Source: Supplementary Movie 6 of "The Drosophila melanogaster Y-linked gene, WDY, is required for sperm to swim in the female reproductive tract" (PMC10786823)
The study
The authors use CRISPR to make deletions near the start of WDY, a gene on the Y chromosome, that are expected to abolish its function. They follow sperm from the mutant males through the male and female reproductive tracts and compare them with control sperm.

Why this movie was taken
It is one of a set filming sperm heads region by region (posterior testis, seminal vesicle, ejaculatory duct, uterus). Here the tissue is the posterior testis of a WDY mutant male, where individualized sperm collect and coil before leaving the testis. Supplementary Movie 5 is the control. Sperm heads carry Protamine-GFP, shown in white on black; tails are not labelled. The tract was dissected and mounted in PBS, with spacers so the coverslip does not press on it. The movie is a screen recording of a fluorescence microscope's preview window, converted to 60 frames per second, so many frames are repeats. Single panel, no clock or scale bar.

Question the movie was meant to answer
What do individual mutant sperm heads do inside the posterior testis: do they change position, and if so, how?

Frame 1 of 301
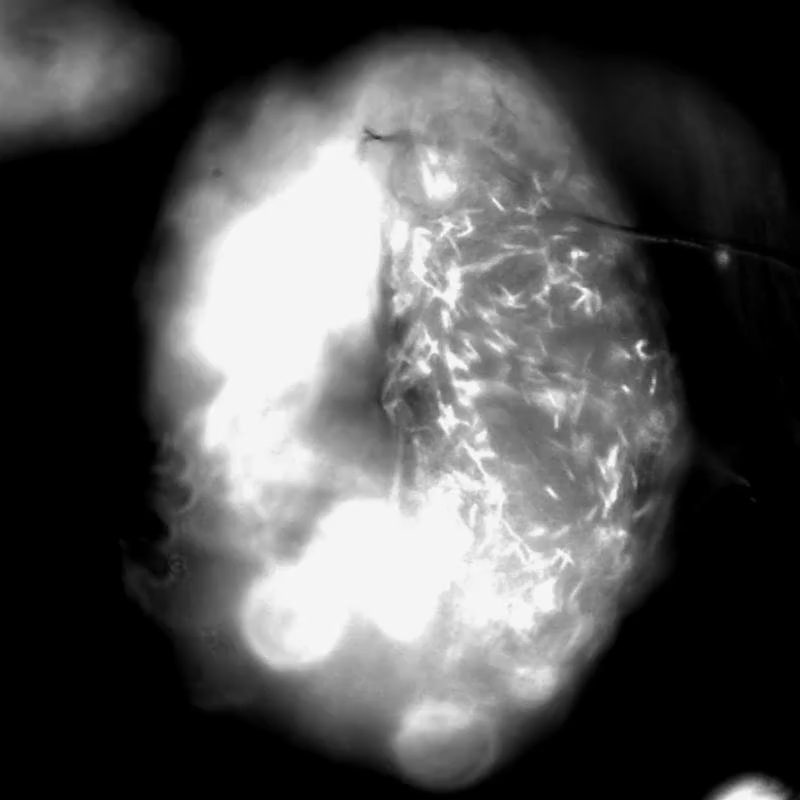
The posterior testis of a WDY mutant is where sperm finish development before leaving for the seminal vesicle. In Drosophila, the 64 spermatids of a cyst elongate together, are individualized into separate membranes, and are then drawn into coils at the testis base. Each sperm is a needle-like head about 10 µm long on a flagellum nearly 2 mm long. Dynein arms slide the axoneme's microtubules to bend that flagellum, so a head is pushed or pulled by a tail we cannot see here. Protamine-GFP marks the compacted nucleus because protamines replace histones late in spermiogenesis.

These mutant males have therefore made heads with condensed, protamine-loaded chromatin. Many appear as separate short needles pointing in varied directions across one side of the tissue, with denser groups toward its middle. This suggests that many have left the tight, parallel arrangement of a cyst bundle. The saturated masses are probably crowded or out-of-focus heads, possibly with autofluorescence, and individual sperm cannot be followed there.

The test is whether loss of WDY leaves tails able to beat and shift these heads. One frame cannot show that. Heads changing place independently of their neighbours would indicate flagellar activity, whereas shared displacement would point to muscle contraction or drift.

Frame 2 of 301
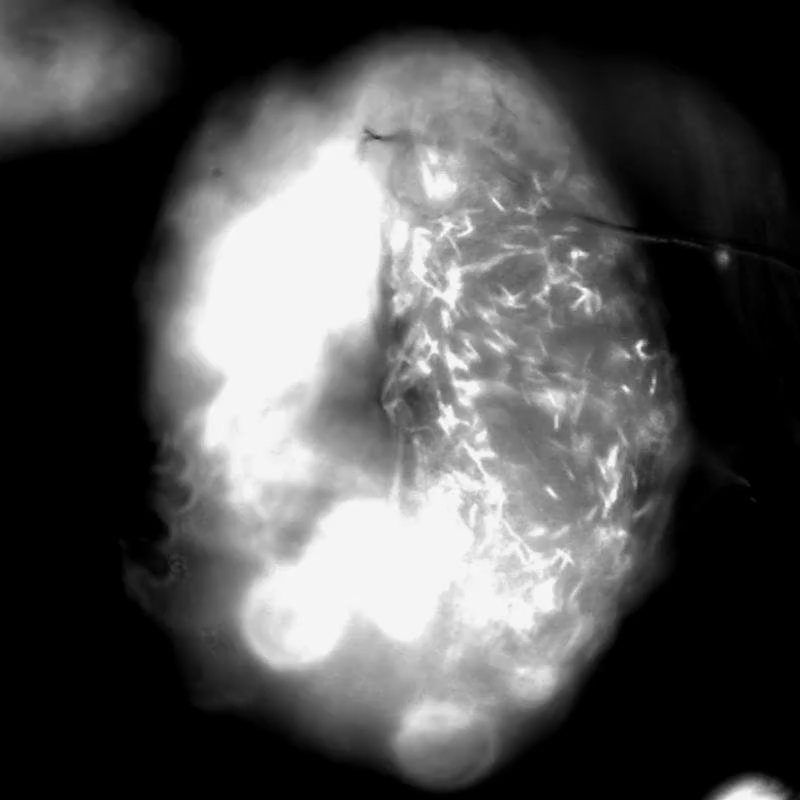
The mutant sperm heads did not visibly move in this interval: each needle we can resolve keeps its place and angle, both where heads lie singly and along the crowded strand beside the saturated mass. The testis wall did not shift either, so no muscle contraction or drift shows.

This says nothing yet about whether the tails can beat. The two frames are about one sixtieth of a second apart, and the recording repeats frames, so this may be the same camera image twice. Even a beating flagellum would probably shift its head very little in that time, because the long tail is packed among others and drags on them. The useful point is a baseline: with the tissue still, any head that later changes position relative to its neighbours can be put down to forces acting on that sperm.

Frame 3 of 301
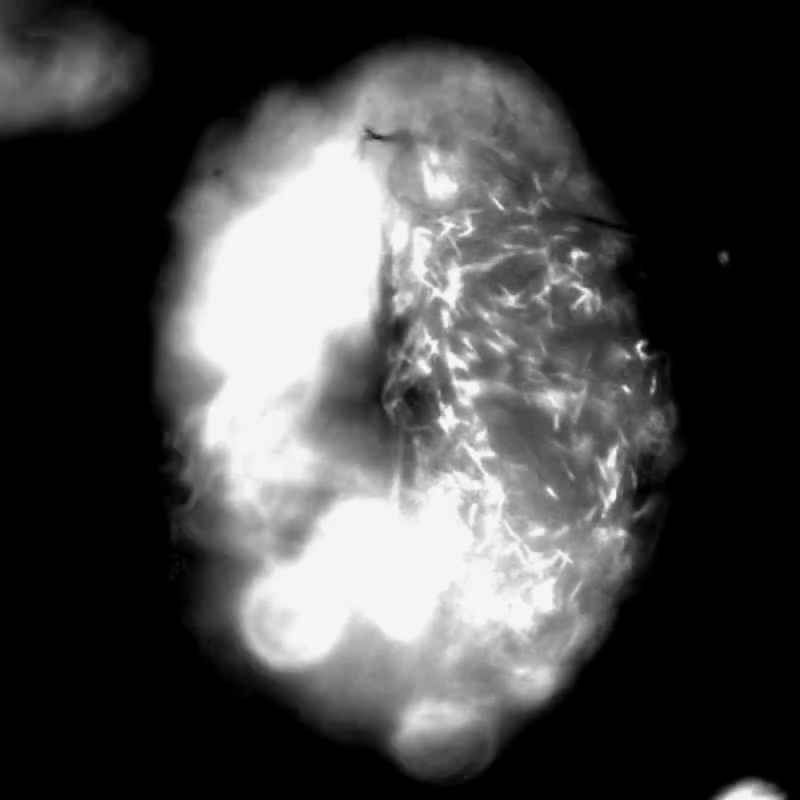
The mutant sperm heads again held still: the scattered needles, the strand of crowded heads and the curled head near the testis edge all keep their positions and angles. The testis has not contracted either. Its outline seems to draw in only because the preview's contrast changed and cut off the faintest signal at the rim and in the thin thread outside the tissue. Muscle shortening would have carried the heads and the rounded masses inward with the wall, and they stayed put. Nor have the nuclei lost Protamine-GFP, since the heads remain as sharp and bright as before.

The interval is still only about one sixtieth of a second, and a change in display does not prove that a new camera image was taken. Whether the WDY-mutant flagella can beat therefore remains open. From here, fading at the dim margin should not be read as tissue or sperm movement.

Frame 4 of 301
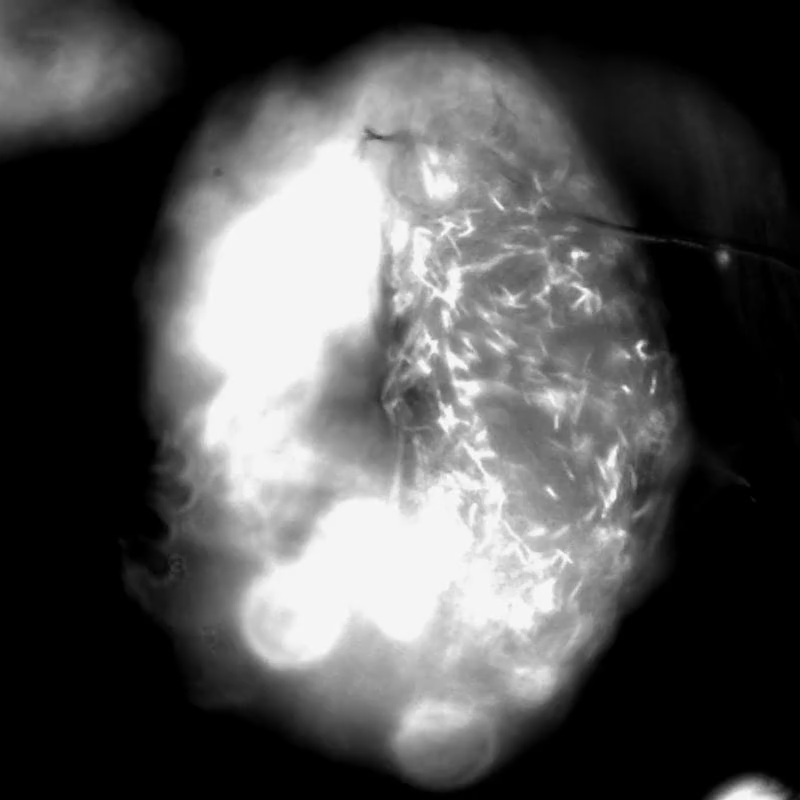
The mutant sperm heads still have not moved. The star-shaped clusters, the lone needles and the curled head near the testis edge keep the same angles and the same spacing from their neighbours. The testis has not relaxed or swollen either: its dim rim, the thread outside it and a faint haze beside it all reappeared at once, while the heads stayed in place. That supports the earlier reading that the preview's contrast had cut off weak signal, since a contracting wall could not rebound this fast without carrying the sperm with it.

The thread crosses the tissue as a dark line and continues outside it as a faint bright one, so it is probably a trachea or a stray fibre. It is too weakly labelled to be a row of Protamine-GFP nuclei. Over these few hundredths of a second, the stillness cannot yet distinguish immotile tails from beating ones.

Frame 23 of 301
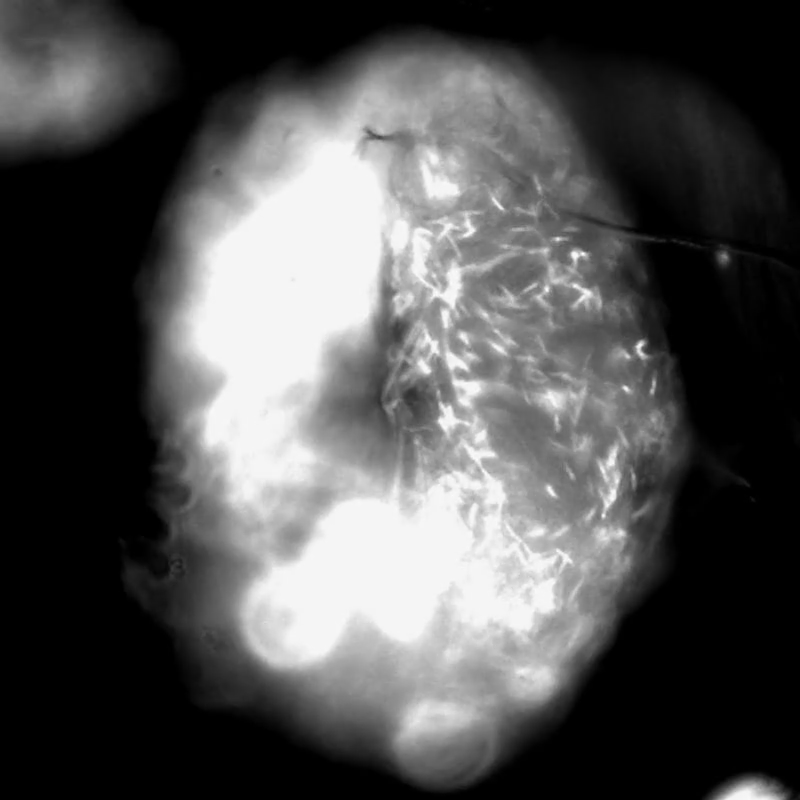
Individual mutant sperm have begun to move over about a third of a second: between the two star-shaped clusters just below the dark thread, an oblique needle that was not visible before becomes a distinct head, probably by sliding or tilting up into the plane of focus. The compact hook and the right-hand star beside it begin to change outline as well, while the curled head near the testis edge, the crowded strand and most lone needles stay as they were.

The testis as a whole does not turn or shorten measurably here, so muscle contraction or drift, which would carry neighbours together, cannot place one new head between still ones. A force acting on that sperm is likelier, either bending of its own unseen flagellum or a pull from a tail it is packed against. No head has yet travelled to a new place. That does not show the tails are immotile, because a bend far along a 2 mm tail may reach its head only slowly through a coiled, crowded mass.

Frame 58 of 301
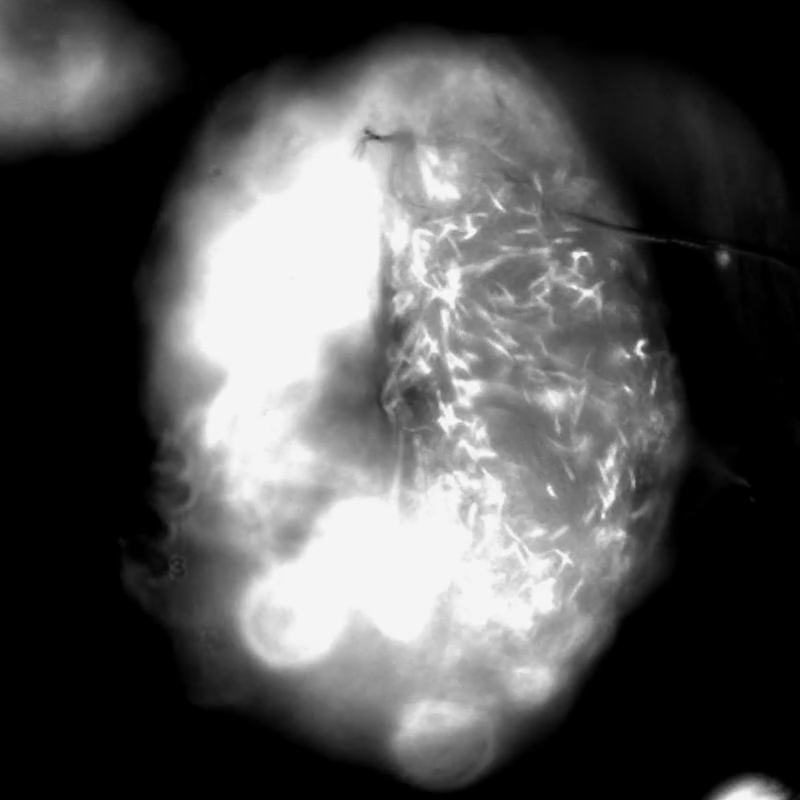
Mutant sperm heads below the dark thread now move smoothly and independently over a little more than half a second, which strengthens the case for tail activity. The compact hook opens into an arch as one limb slides over its top and down the far side, step by step. In the star-shaped neighbour one arm swings outward and starts to project beyond the cluster. A short rod among the scattered heads creeps downward by about a quarter of its length. The curled head near the testis edge and most lone needles hold their places, and the testis sways by much less than these heads move, so contraction or drift cannot explain them.

Each head progresses steadily in one direction, more like a head being drawn or pushed along its own tail's path than one shaken back and forth. Dynein-driven bending of that flagellum is the likeliest cause, though a neighbour's moving tail could pull it. The distances are still shorter than a head, and tight packing alone could limit them, so the small range cannot be assigned to loss of WDY.

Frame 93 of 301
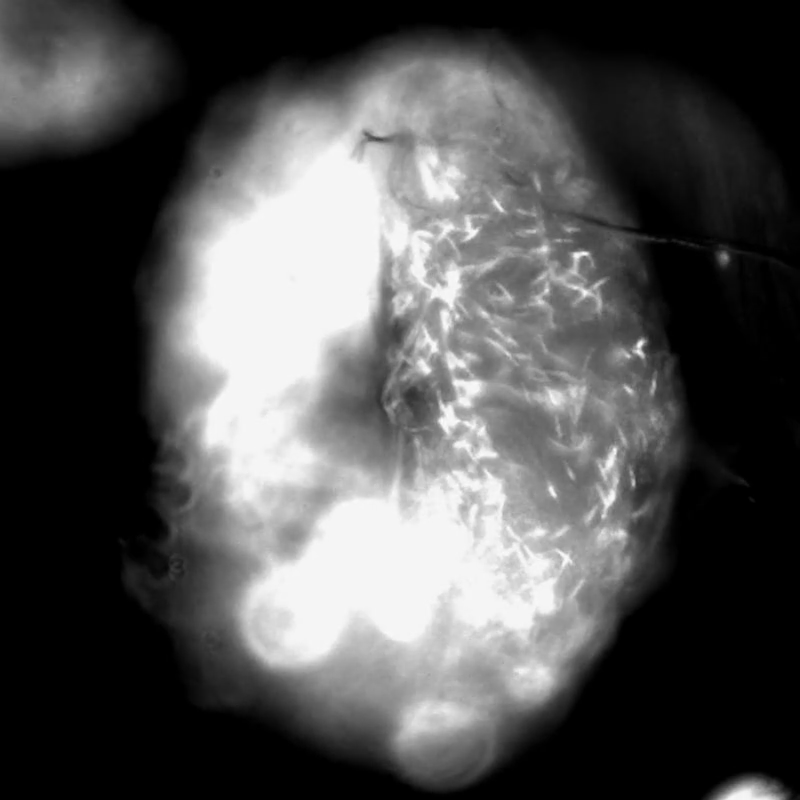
More mutant sperm heads are now moving independently, which makes it likelier that at least some WDY-mutant flagella can bend. Over about 0.6 s the curled head near the testis edge, which had held its shape until now, kinks and becomes branched, mostly in the first half of the interval. Below the dark thread the outer limb of the arch keeps lengthening, and the projecting arm of the star slides further out from its cluster. In the middle of the scattered heads a bright patch dims enough to show separate strands, and the shallow curve beneath it becomes more distinct.

The crowded strand and many lone needles stay nearly put, and the testis shifts only slightly as a whole, so neither contraction nor drift explains such varied changes. Tail bending probably moves and tilts these heads, though neighbours crossing at different depths could mimic a change of shape. The arm and the arch limb continue in the directions they were already taking, so they are not simply rocking. Without the control, this cannot separate a propulsion defect from ordinary restraint by packed tails.

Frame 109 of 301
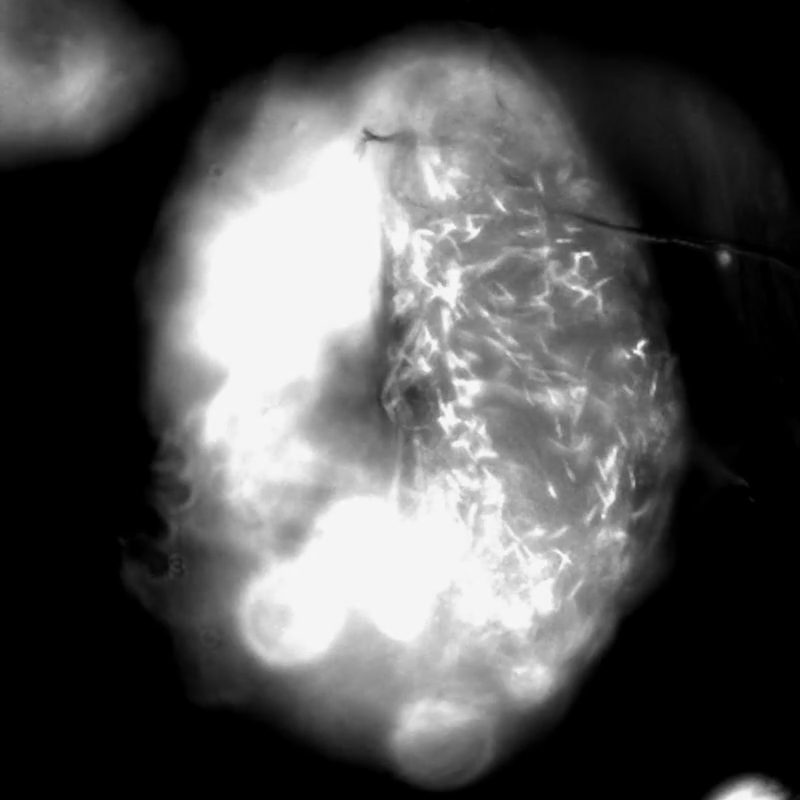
The testis itself begins to sway in this quarter of a second, while the individual mutant heads are fairly quiet. The rounded masses at its lower end and the loose fringe on that side shift together by about a tenth of a head length, as the opposite end moves slightly the other way, a turn of less than half a degree. The separate tissue beside the testis swells and brightens in the same period. Contraction of muscle in that tissue or in the testis sheath is probably pulling on the preparation, though the muscle itself is not labelled.

This shared motion is too small to explain how far the heads had already rearranged. The branched head near the edge keeps its form, while the arch limb and the projecting arm of the star advance only slightly, so the earlier changes did not spring back. That suits slow or intermittent progress rather than a rapid beat swinging the heads widely. A fast, small oscillation could still be missed, because only about ten camera images are recorded per second.

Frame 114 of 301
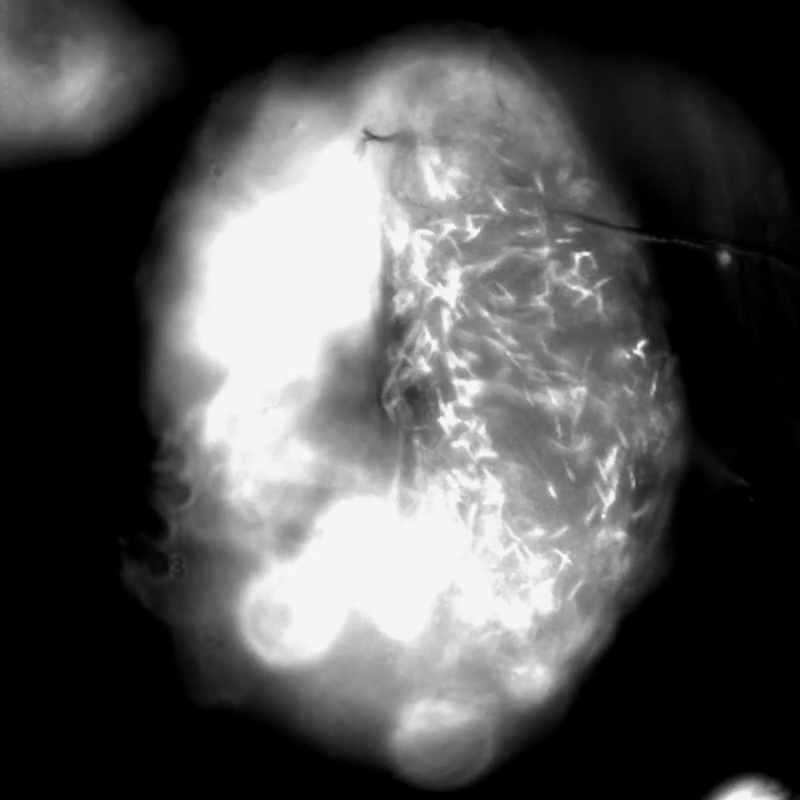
Nothing can be learned about the sperm from this interval of less than a tenth of a second, because the recording is still repeating the same camera image. The branched head near the testis edge, the arch, the star with its projecting arm and the rounded masses therefore cannot appear to move, whatever the flagella and muscles are doing. The stillness is neither evidence that WDY-mutant tails are resting nor evidence that the sway of the testis has stopped. Movement has to be judged from one new camera image to the next, roughly every tenth of a second.

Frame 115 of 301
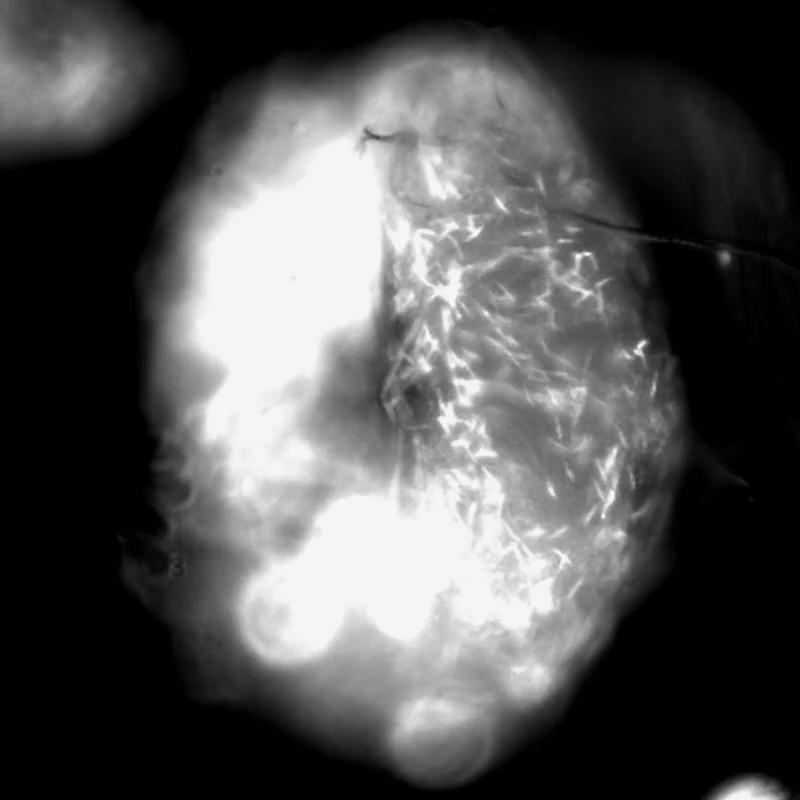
The whole testis moves in this step, the first new camera image in about a tenth of a second. The rounded masses, the fringe beside them and the lower heads shift together by close to a tenth of a head length, in the direction they were already going, while the opposite end moves slightly the other way. A coherent shift of this kind comes from the tissue rather than from sperm tails: probably muscle shortening in the testis sheath or a tug from the separate tissue alongside, which is near its brightest and most swollen.

Relative to their neighbours, the mutant heads hardly change. The arch, the star with its projecting arm, the branched head near the edge and the crowded strand keep nearly the same angles. The finer texture in the haze around the large saturated mass belongs to the same new image and shifted tissue, and does not report sperm stirring at depth. This sway must be subtracted before small movements of heads are attributed to flagella.

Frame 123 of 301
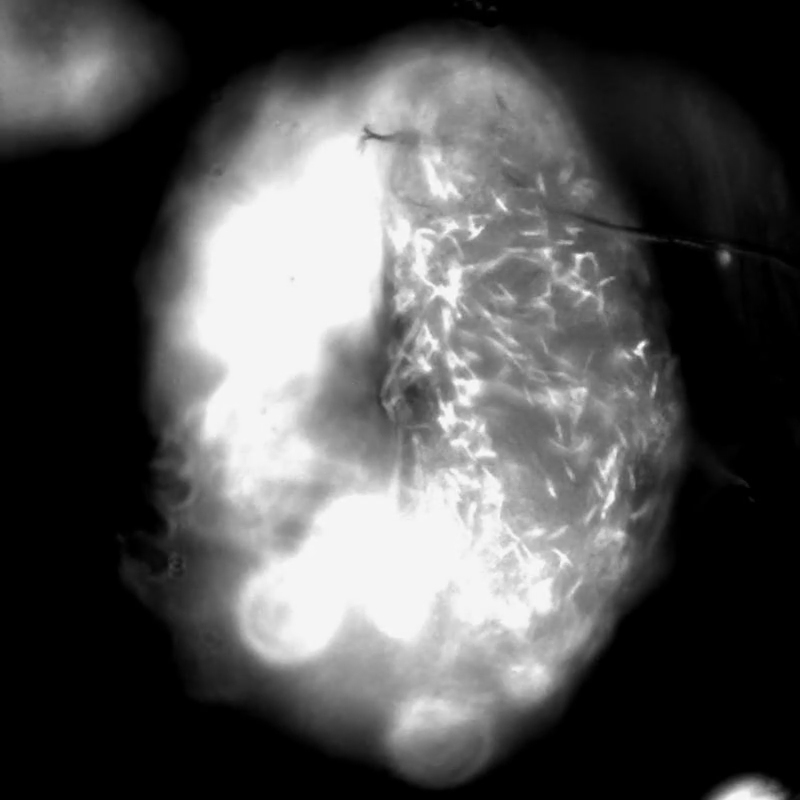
The testis continues its slow sway over this eighth of a second, and a few mutant heads move a little within it. The rounded masses have now gone about a quarter of a head length since the sway began, carrying nearby heads with them. Below the dark thread, the projecting arm of the star slides slightly further from its cluster, and the descending limb of the arch grows thinner and reaches lower. The branched head near the testis edge looks a little more compact. These differences between close neighbours are more than the shared sway can give.

The arm and the limb have been moving the same way for more than a second, which favours heads advancing slowly along curved paths over heads rocking about a fixed point. Bending of unseen tails is the likeliest driver, with pulling by neighbours as the alternative. Small tilts in depth could exaggerate the changes, which are near the limit of what can be resolved here. Most lone needles and the crowded strand keep their arrangement.

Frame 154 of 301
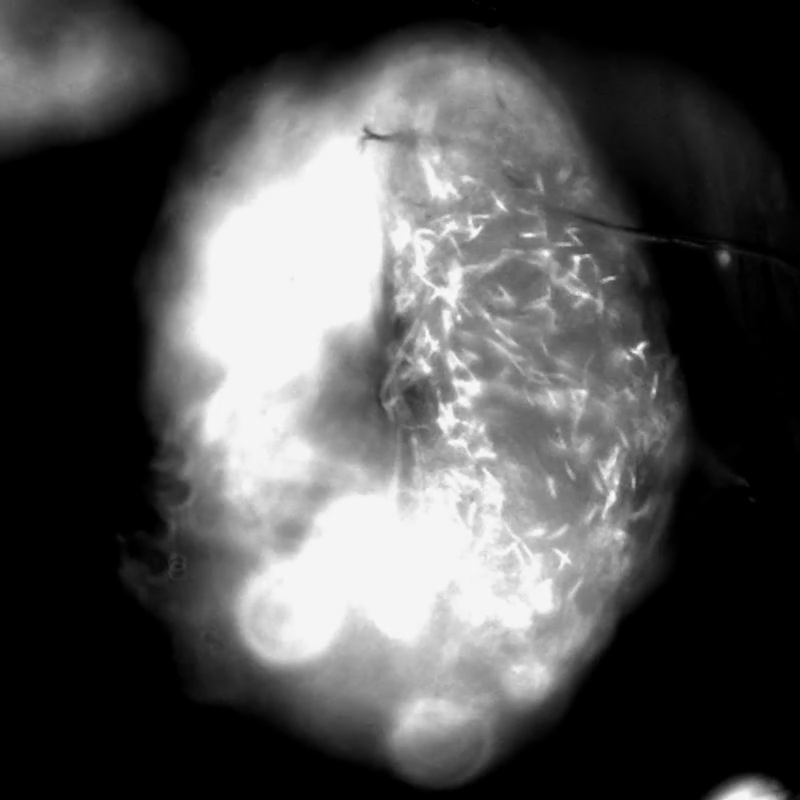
Several mutant sperm heads travel relative to their neighbours within about half a second, the strongest sign so far that some WDY-mutant tails are active. Just below the dark thread, the arm that had been projecting from the star comes free: it glides clear as a single short needle and flattens as it goes, leaving the rest of the star behind. The outer limb of the arch slides down and away, so the arch loosens, and another slanting needle comes into view above it. In the middle of the scattered heads the shallow curve breaks into smaller pieces, and a short rod above it disappears as an elongated shape. The branched head near the edge opens into a cross.

The testis only begins to swing back from its sway, by less than a tenth of a head length, and these heads go in different directions, so tissue motion does not drive them. Dynein-driven bending of unlabelled tails is probably moving them, some tilting in depth as they go, though tails sliding past one another could pull some passively. The crowded strand changes far less.

